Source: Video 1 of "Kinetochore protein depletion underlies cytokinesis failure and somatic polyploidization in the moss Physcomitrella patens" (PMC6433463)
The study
The authors put fluorescent tags on conserved kinetochore proteins in living moss protonemal cells and film where each one is during cell division; separately, they knock several of them down by RNAi.

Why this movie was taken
It is part of the basic localization survey, in lines without RNAi. Five rows, each a different line: Citrine-CENP-A (centromeric histone H3 variant, expressed ectopically), KNL2-Citrine, Citrine-CENP-C, Citrine-CENP-O and Citrine-CENP-S (tagged at their own genes). CENP-C, -O and -S are homologues of subunits of CCAN, the inner kinetochore network known from animals and yeast. Columns: left, Citrine (green); middle, microtubules (MTs, mCherry-tubulin, magenta); right, merged. Chloroplasts autofluoresce in the green channel and are not tagged protein. Brightness/contrast of the CENP-O row was enhanced, so its intensity cannot be compared with the other rows. Single focal plane, one image every 30 s; printed clock (min:sec) runs from 00:00 to 15:30. Scale bar 10 µm.

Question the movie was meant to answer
Where is each tagged protein in the cell as division proceeds, and does its distribution change over time?

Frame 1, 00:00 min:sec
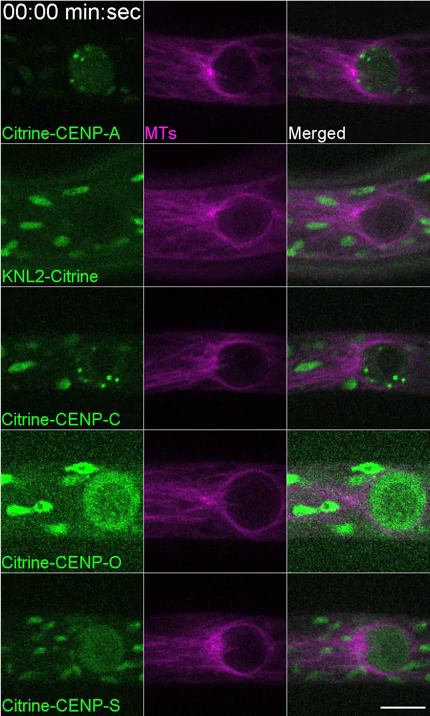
These are moss protonemal cells, filament cells that divide without centrosomes. Microtubules growing around the nucleus become the spindle and attach to chromosomes at kinetochores, which are built on centromeres marked by CENP-A. In animals and yeast, CCAN proteins stay on that chromatin throughout the cycle and link it to the outer, microtubule-binding layer. The survey asks whether the moss homologues do the same, or come and go as division proceeds.

All five cells are still before nuclear envelope breakdown, probably in prophase: tubulin is excluded from a round nucleus and enriched around it, and cytoplasmic microtubules converge on one side. That side is probably apical, since in other work on this moss a microtubule cap forms at the apical side of the prophase nucleus (PMC9072379).

The proteins already differ. CENP-A and CENP-C mark centromeres as discrete spots, many near the nuclear edge; CENP-A also has a nucleoplasmic pool, perhaps partly due to ectopic expression, whereas CENP-C has little. CENP-O and CENP-S are nuclear without clear centromeric spots, so most of each is not concentrated at centromeres. CENP-S is spread evenly, while CENP-O forms a broad shell around a dimmer centre, probably the nucleolus. KNL2 shows no spots, and its nucleus is dimmer than the cytoplasm; the bright bodies are chloroplasts. One focal plane misses centromeres above and below, so spot number is not chromosome number, and KNL2's absence is provisional.

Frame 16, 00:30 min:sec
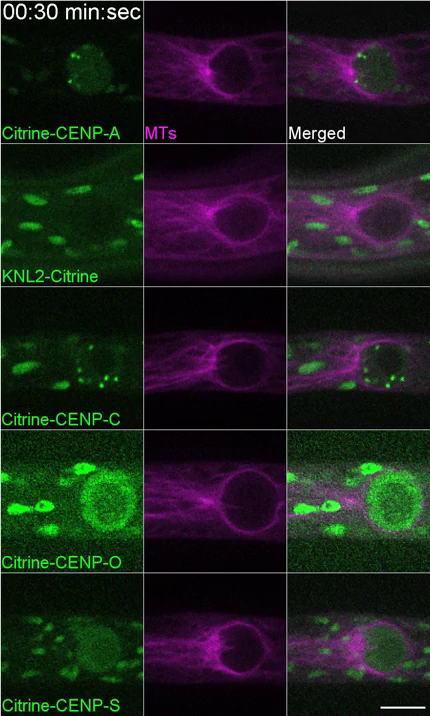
The five nuclei are still closed. Tubulin stays outside each one and the microtubule focus on one side persists, so none of the cells has reached envelope breakdown in these 30 s. In the CENP-O and CENP-S cells, fine microtubule strands run from that focus a short way over or into the nuclear outline. They may be pressing on and folding the envelope, though a single plane cannot exclude microtubules lying just above or below it.

CENP-A and CENP-C keep their spots at nearly the same places around the nuclear edge, as expected if both are held on centromeric chromatin; small differences probably reflect nuclear movement or focus. CENP-S remains diffuse in the nucleus, and KNL2 still shows no spots. CENP-O keeps its shell around a dimmer centre almost unchanged, so the pattern is a stable feature of this nucleus rather than protein moving outward; the nucleolus probably takes up the centre.

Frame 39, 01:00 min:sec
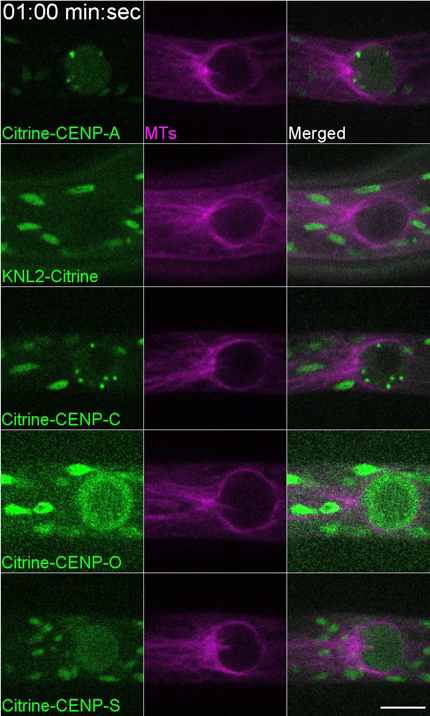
The five cells are still in prophase with closed nuclei. Tubulin remains outside, and CENP-A, CENP-O and CENP-S keep their nuclear pools, so the envelope is still a working barrier. The microtubule strands reaching from the one-sided focus into the nuclear outline persist for a second time point in the CENP-O and CENP-S cells. Short ones also show in the CENP-A and CENP-C cells. This persistence favours bundles lying along the nuclear surface or in folds of the envelope over chance crossings, but one plane cannot settle which. Since tubulin has not flooded in, they are probably not a sign of rupture.

CENP-C holds the same arc of spots, with only small shifts. In the CENP-A cell, a spot opposite the brightest one is clearer, probably a centromere moving into focus rather than newly loaded protein. CENP-O and CENP-S show no clear centromeric spots, and KNL2 remains undetected at centromeres. No protein has visibly redistributed yet.

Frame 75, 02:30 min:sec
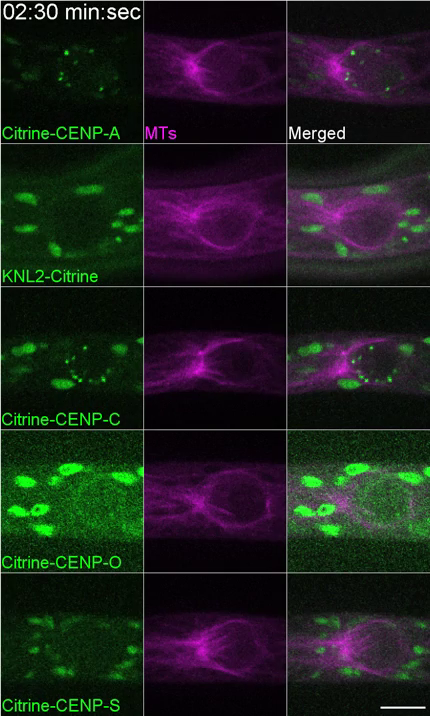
The nuclear envelope has lost its barrier in all five cells, most clearly between 02:00 and 02:30, so they are entering prometaphase. Tubulin now enters the former nuclear space, and microtubules fan into it from the one-sided focus. The matching timing probably means the films were aligned to this event.

The diffuse nuclear CENP-A and CENP-S disperse within the same 30 s, and CENP-O's shell mostly fades, suggesting that these pools were largely soluble or loosely held. CENP-O and CENP-S had already dimmed somewhat by 02:00, from early leakage, bleaching or focus. Neither gains clear centromeric spots.

CENP-A and CENP-C spots persist, consistent with stable attachment to centromeric chromatin. More are visible, and some have shifted, probably as chromosomes move through the focal plane; loss of CENP-A's haze also exposes faint spots. Whether microtubules have captured them is unresolved. KNL2 remains undetected at centromeres.

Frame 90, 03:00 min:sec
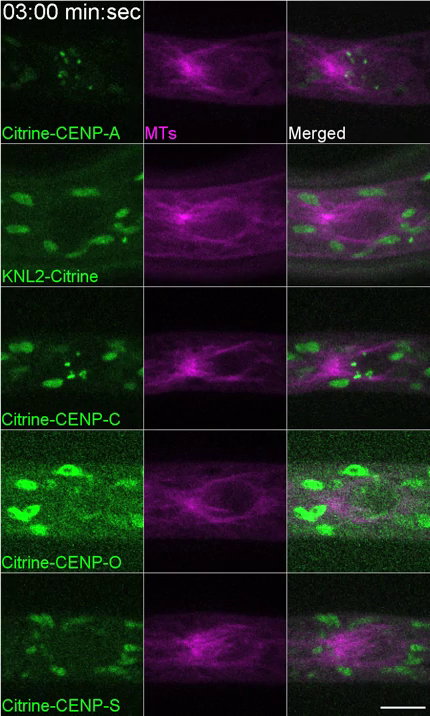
The cells move further into prometaphase as microtubules from the one-sided focus invade and reshape the former nuclear space. The CENP-S cell shows this best, with a dense fan reaching well inside. In the KNL2 and CENP-O cells the round cavity narrows to a lens shape, and no second focus yet matches the first, so the forming spindles remain lopsided.

CENP-A and CENP-C spots now cluster on the side nearest the focus, and most of those farther away are gone from this plane. Centromeres have probably been drawn in by early microtubule attachments, by minus-end-directed motors (kinesin-14s are candidates, since land plants lack cytoplasmic dynein, PMC5852081), or by collapse of the nuclear space. Loss of focus could add to this, and individual spots cannot be followed across 30 s.

CENP-O is no longer enriched in its shrinking, tubulin-poor cavity, so its soluble nuclear pool has dispersed. A faint trace remains along the cavity edge facing the focus, the side where CENP-A and CENP-C centromeres gather in their own cells; it could be CENP-O on chromosomes or leftover envelope-associated signal. CENP-S and KNL2 show no centromeric spots.

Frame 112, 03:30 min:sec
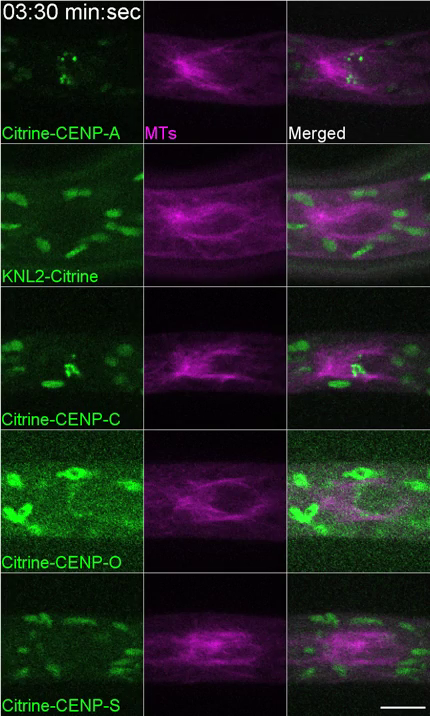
The cells continue to build their spindles from one side, and centromeres gather further. CENP-A spots condense into two groups across the cell axis and CENP-C spots into a compact cluster, all just inside the microtubule focus. This tightening fits capture and transport along microtubules or compression by the bundles advancing on both sides, clearest in the CENP-C cell, though focus changes may contribute. The centromeres are not yet a metaphase plate, because the spindles remain lopsided. The CENP-S cell is furthest along: lengthwise bundles now fill most of its former nuclear space, and tubulin is less concentrated at the original focus.

CENP-O's faint trace along the focus-facing edge of the tubulin-poor cavity is now a clearer dotted arc, while the rest of the cavity stays empty of it. It could be weak CENP-O at gathered centromeres or chromosomes, but also membrane-associated signal or chloroplast autofluorescence at the cavity edge; with enhanced contrast and no centromere marker in that cell, I would not call it kinetochore localization. CENP-S and KNL2 still show no centromeric spots.

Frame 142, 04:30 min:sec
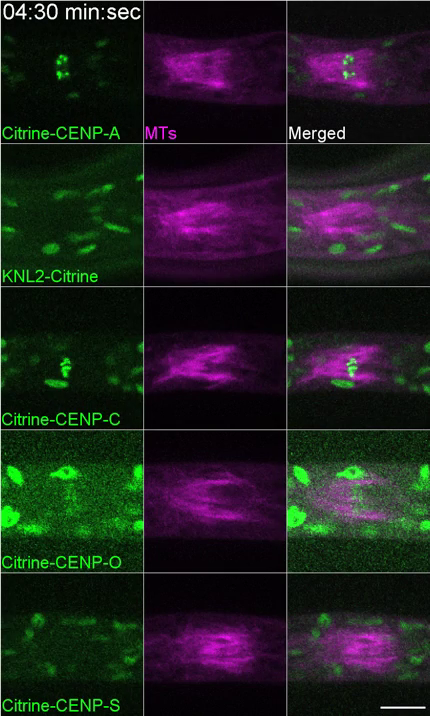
The cells are turning one-sided microtubule arrays into spindles and bringing their centromeres into line. In the CENP-A cell the sharp focus opens into a blunt-ended barrel, and the spots draw into a narrow band across its middle. CENP-C spots tighten into a short bar, with bundles extending past it on both sides. This is congression toward a metaphase plate, probably because kinetochores now engage microtubules from both directions, although attachments are not resolved. Bundles also fill the former cavity in the KNL2 cell, while the CENP-O cell lags, with few microtubules in its far half.

CENP-O's faint arc has become a weak, speckled band across the spindle, much like the aligning centromeres in the other lines. That makes chloroplast signal or leftover envelope less likely than I suggested, and favours a small amount of CENP-O at kinetochores or on chromosomes. Without a centromere marker I cannot separate these. KNL2 and CENP-S still show no centromeric spots, even with a well-formed spindle in the CENP-S cell.

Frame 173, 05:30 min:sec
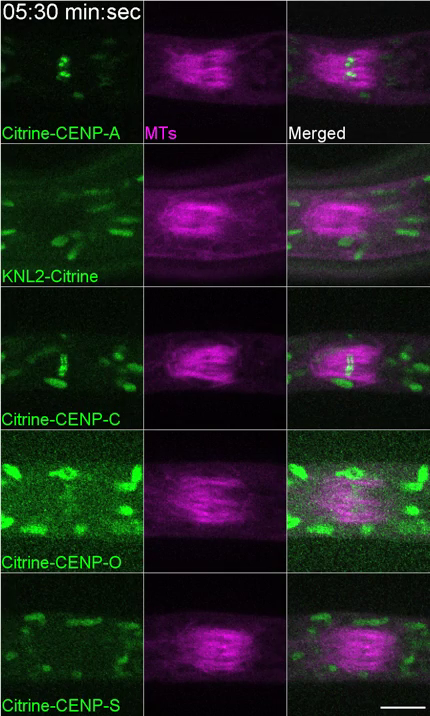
The cells reach or approach metaphase, with sister kinetochores apparently bi-oriented. The CENP-C bar has resolved by 05:30 into two parallel rows, roughly 1 µm apart, facing opposite poles. This fits sisters being pulled apart by microtubules from both sides while cohesin still holds them together. The small gap favours metaphase tension over anaphase, though a single time point cannot exclude the very start of separation. CENP-A spots also stay in a narrow band, with some apparently paired along the spindle axis.

The spindles become more even barrels. The CENP-O cell largely catches up as bundles fill its far half, and the KNL2 spindle grows denser and blunter. Bundles ending near the centromere rows in the CENP-C cell are probably kinetochore fibres.

CENP-O's weak midzone band persists but is no sharper and never resolves into paired rows, so any kinetochore pool remains slight and unproven. CENP-S and KNL2 show no centromeric signal even with well-formed spindles, so their absence is not simply a delay in spindle assembly.

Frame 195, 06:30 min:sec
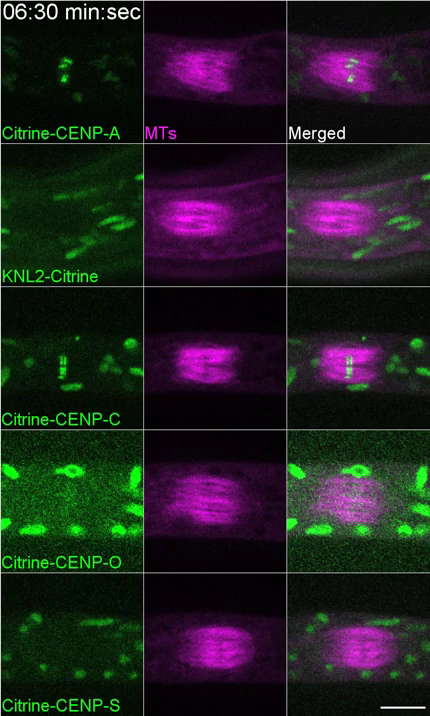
The cells hold in metaphase while their spindles become more symmetrical. CENP-C's two rows straighten but stay about 0.8 µm apart for the whole minute. Anaphase would have widened that gap, so the 05:30 rows were indeed bi-oriented sisters under tension, still held together, probably by cohesin. CENP-A spots also stay at the spindle equator, some as axial pairs; their changing tilt probably reflects small chromosome movements or focus.

In the CENP-C cell, the leftover microtubules at the original one-sided focus recede, leaving a shorter, blunt-ended barrel with the centromeres near its middle. The KNL2 and CENP-O spindles also even out. Pole-directed forces and microtubule turnover are probably balancing the two halves, while the checkpoint may be delaying anaphase, though neither is reported here.

CENP-O's midzone band is slightly weaker but stays in the same place across the spindle, like the aligned centromeres of the other cells. That persistence makes a small pool on aligned chromosomes or kinetochores more likely than noise, although no paired rows resolve. CENP-S and KNL2 still show no centromeric signal.

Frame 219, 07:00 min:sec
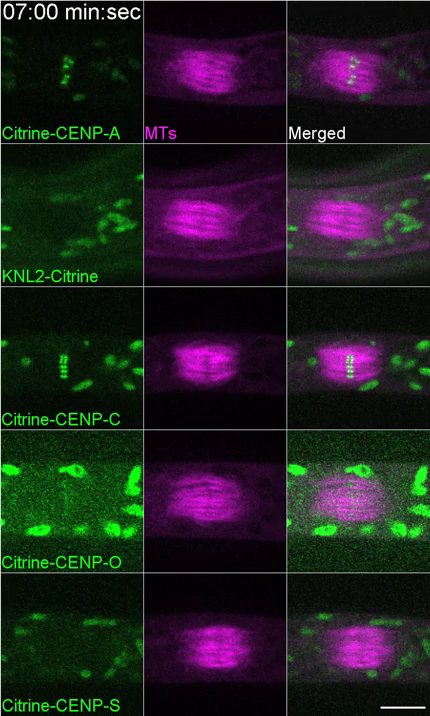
The cells remain in metaphase, with bi-oriented sisters held under steady tension. CENP-C's rows now resolve into about four side-by-side pairs still a little under 1 µm apart, so cohesion has not visibly given way. In the same cell, a narrow tubulin-poor line now crosses the spindle equator where the CENP-C pairs sit. This supports the earlier kinetochore-fibre reading: many microtubules probably end at the paired kinetochores, leaving the chromatin between them poor in microtubules. CENP-A spots also stay at the equator, more clearly spread across the spindle and partly paired, probably through small chromosome movements or focus.

CENP-O's midzone signal narrows from a band to a faint, thin line across the equator, much as the centromeres of the other cells have drawn into a tight plate. The line again favours a little CENP-O at aligned kinetochores or chromosomes, but no pairs resolve. CENP-S and KNL2 still show no centromeric signal.

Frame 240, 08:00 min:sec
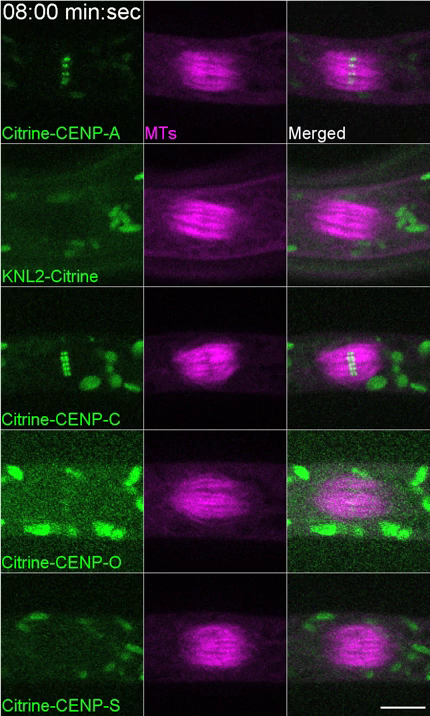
The cells remain in metaphase, with sisters still held together, but their spindles keep moving and remodelling. In the CENP-C cell, the paired rows tilt as a unit by about 6 degrees between 07:30 and 08:00 while the spindle's bundles tilt too, and the gap stays close to 0.8 µm. The kinetochores are therefore probably being carried by a turning spindle to which they are firmly attached, rather than separating. The tubulin-poor line between them persists at that equator, so the kinetochore fibres probably stay attached through the turn. CENP-A spots straighten into a tidier column, some drawn out along the spindle axis as expected of closely spaced sisters.

In the KNL2 cell, microtubules gather into fewer, thicker, well-separated bundles, probably maturing kinetochore fibres with bridging microtubules, yet KNL2 shows no centromeric signal. CENP-O's equatorial line weakens by 08:00 but keeps its place, so a slight enrichment remains. CENP-S remains undetected at centromeres.

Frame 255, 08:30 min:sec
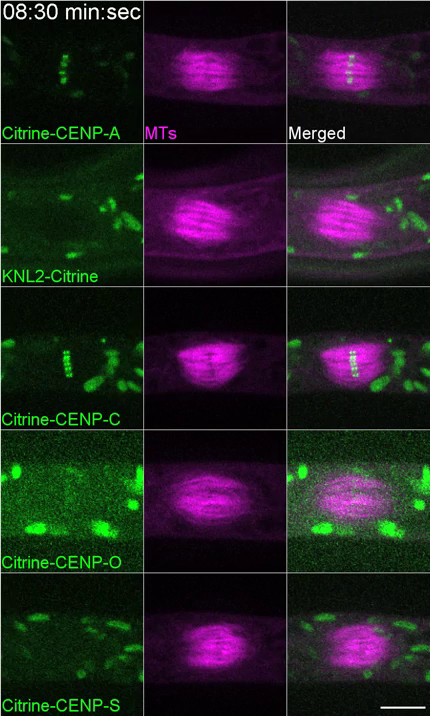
The cells remain in metaphase, with sister kinetochores still joined under tension while their spindles shift and reshape. In the CENP-C cell, the paired rows stay about 0.8 µm apart and keep nearly the tilt they took on at 08:00, so anaphase has not begun and the plate has neither turned further nor swung back. The tubulin-poor line stays at the equator where the pairs sit, again as expected if many microtubules end at the kinetochores. This spindle also broadens at one corner, probably because its acentrosomal poles are loosely focused and can splay.

CENP-A spots hold their column across the spindle. The KNL2 cell keeps its thick bundles without centromeric KNL2, and CENP-S is likewise undetected there. CENP-O's equatorial line is faint but still in place, so it neither builds up nor disappears.

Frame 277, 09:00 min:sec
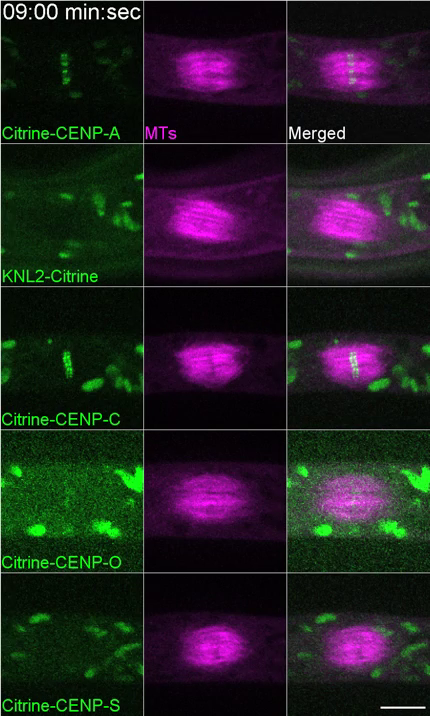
The cells remain in metaphase: sisters are still held together while the spindle microtubules around them keep rearranging. CENP-C's paired rows stay about 0.8 µm apart and keep their slight tilt, so neither anaphase nor further rotation has begun. The corner of that spindle that had splayed by 08:30 draws back into a blunter, more even barrel. The flare was therefore short-lived, as expected if loosely focused poles are continually reshaped by microtubule turnover and crosslinking motors, though a focus shift could contribute.

In the CENP-A cell, microtubules gather into a few thicker bundles with clearer gaps. The CENP-A spots broaden along the spindle axis but stay at the equator, which fits sister centromeres under tension that are too close to resolve cleanly.

CENP-O's faint equatorial line is slightly stronger again in the same place, continuous with the line seen since the chromosomes aligned. KNL2 and CENP-S still show no centromeric signal.

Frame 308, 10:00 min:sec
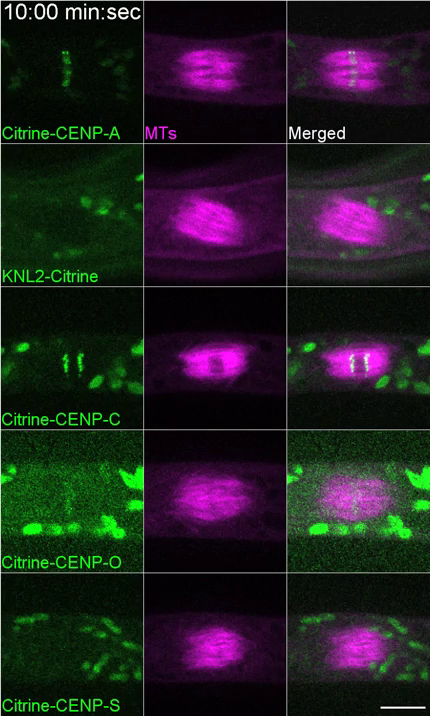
The CENP-C cell enters anaphase: its sister kinetochores separate toward opposite poles. The rows straighten by 09:30 with their gap only slightly wider, then stand about 3 µm apart at 10:00, so cohesion was probably lost between those images, as separase cleaved cohesin. Each sister moved roughly 1 µm in at most 30 s. CENP-C stays bright on both rows, so it is retained as kinetochores are pulled poleward.

A tubulin-poor block opens between the rows, flanked by bundles, while tubulin concentrates poleward of them. Spindle length changes little, which favours shortening kinetochore fibres (anaphase A) over pole separation. The block is probably largely chromatin and chromosome arms trailing behind the kinetochores.

The other spindles show no such gap and are probably still in metaphase. CENP-A holds its equatorial column between thickening bundles, with one pair clearly resolved. CENP-O's dotted equatorial line is clearer, strengthening the case for a little CENP-O at aligned chromosomes or kinetochores. KNL2 and CENP-S remain undetected there.

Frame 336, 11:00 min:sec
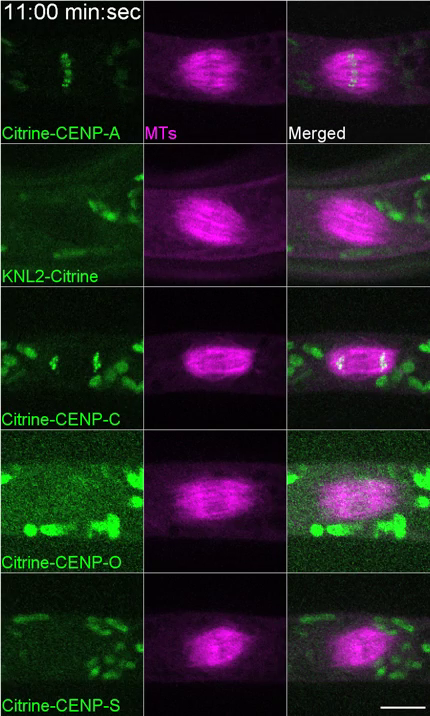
The CENP-C cell carries its chromosomes through the first half of anaphase. Its sister centromeres go from about 3 µm apart to about 6 µm at 10:30 and nearly 10 µm at 11:00, so each moves poleward at a fairly steady 3 µm/min. The spindle lengthens by only about 1 µm while the rows approach its ends, which strengthens the case for anaphase A: kinetochore fibres are probably shortening by depolymerization. CENP-C stays on both compacting sets throughout. Lengthwise bundles increasingly occupy the space between the sets as the tubulin-poor block fades, probably because chromosome arms have been drawn out and interzonal microtubules persist or grow there. These could later contribute to the phragmoplast.

The CENP-O cell probably enters anaphase too. Its equatorial line broadens at 10:30 and is spread over about 7 µm of the spindle axis by 11:00, while a tubulin-poor block opens at the same equator between two denser halves, as it did in the CENP-C cell. The weak CENP-O signal is probably dividing with the chromosomes, although separate rows are not yet clear. CENP-A remains in a partly paired equatorial column, still metaphase. The CENP-S spindle tilts, and CENP-S and KNL2 remain undetected at centromeres.

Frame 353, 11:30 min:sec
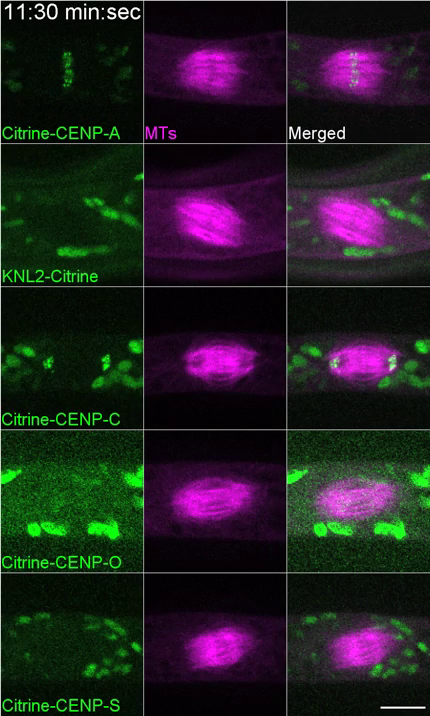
The CENP-C cell continues anaphase without slowing: its centromere sets move from nearly 10 to 13 µm apart in 30 s, still roughly 3 µm/min each. The spindle does not lengthen and the compact CENP-C sets now lie near its ends, which again points to kinetochore-fibre shortening as the main driver. CENP-C remains centromeric as the chromosomes gather near the poles.

Tubulin now fills the space between the sets, flanked by outward-bowing bundles, while a tubulin-poor pocket appears around each set, clearer on one side, probably its packed chromatin. Interzonal microtubules are probably being retained or newly made, a likely start to phragmoplast assembly.

The CENP-O cell is also in anaphase. Its weak signal now forms two separate patches about 7 µm apart along a tilting, lengthening spindle, the one nearer the original focus being clearer. This is what a small amount of CENP-O on separating chromosomes or kinetochores would look like; the other patch lies near a chloroplast and is less certain.

CENP-A's equatorial column resolves more clearly into closely paired rows, just under 1 µm apart, as expected of metaphase sisters under tension. KNL2 and CENP-S remain undetected at centromeres.

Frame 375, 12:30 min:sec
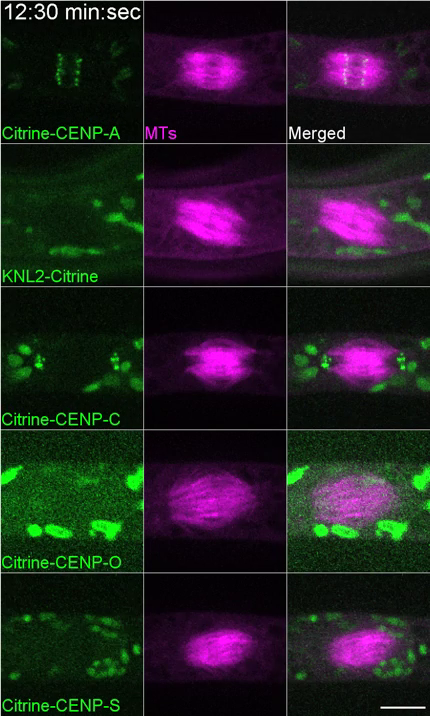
The CENP-A cell enters anaphase, while the CENP-C cell finishes pulling its chromosomes apart. CENP-A's paired rows are about 2 µm apart at 12:00 and 4 µm at 12:30, so cohesion was probably lost shortly before 12:00. CENP-A stays on both rows as sisters separate, matching CENP-C.

In the CENP-C cell, centromere sets go from 13 to about 16 and then 17 µm apart, so poleward movement slows sharply after 12:00. The sets now lie beyond the main tubulin mass, which retreats from the poles and concentrates between them. Kinetochore fibres have probably largely depolymerized while interzonal microtubules are kept or added, strengthening the case for an early phragmoplast.

The CENP-O cell continues anaphase. Its two weak patches move to about 11 µm apart at 12:00, close to the CENP-C cell's pace, and the one nearer the original focus keeps moving poleward at 12:30. The array stretches to about 18 µm at 12:00, tubulin fills its midzone, and CENP-O between the patches drops below the surrounding cytoplasm. In the CENP-S cell the equatorial gap in tubulin fills and the array lengthens, so it has probably entered anaphase too, though no centromere marker confirms it. KNL2 and CENP-S remain undetected at centromeres.

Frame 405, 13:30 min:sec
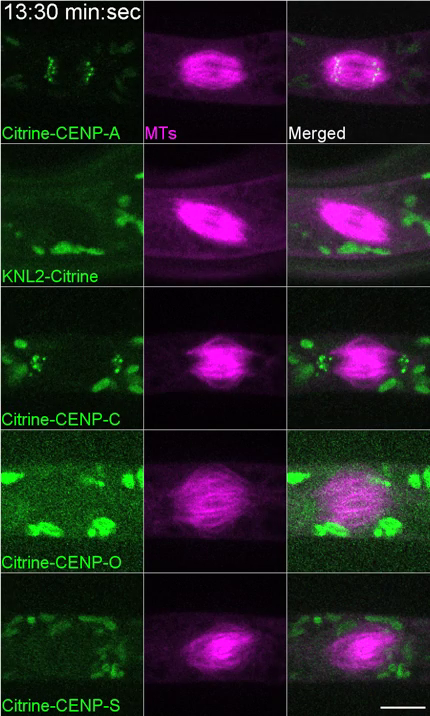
The CENP-A cell carries its sisters through most of early anaphase. Its rows go from about 4 to 6 and then 8.5 µm apart, roughly 2 µm/min each and slower than in the CENP-C cell. The spindle lengthens by less than 1 µm as the rows near its ends, so kinetochore-fibre shortening probably dominates here too, while bundles fill and bow around the space between the rows. CENP-A stays on both sets throughout.

In the CENP-C cell, the sets drift only from about 17 to 18 µm apart, so poleward movement is nearly over. CENP-C spots remain but scatter slightly within each set, perhaps through relaxing tension or focus. Tubulin shortens further into a dense block between the sets, as expected of an early phragmoplast.

The CENP-O array becomes shorter, wider and bowed, as in late anaphase, and its clearer CENP-O patch moves past the array's end on the side of the original focus, about where a chromosome set would lie. The CENP-S array brightens at its centre and leaves tubulin-poor pockets near one end, much like the CENP-C cell's late anaphase. The KNL2 spindle narrows and lengthens around a tubulin-poor patch at its middle, probably early anaphase. Neither KNL2 nor CENP-S appears at centromeres.

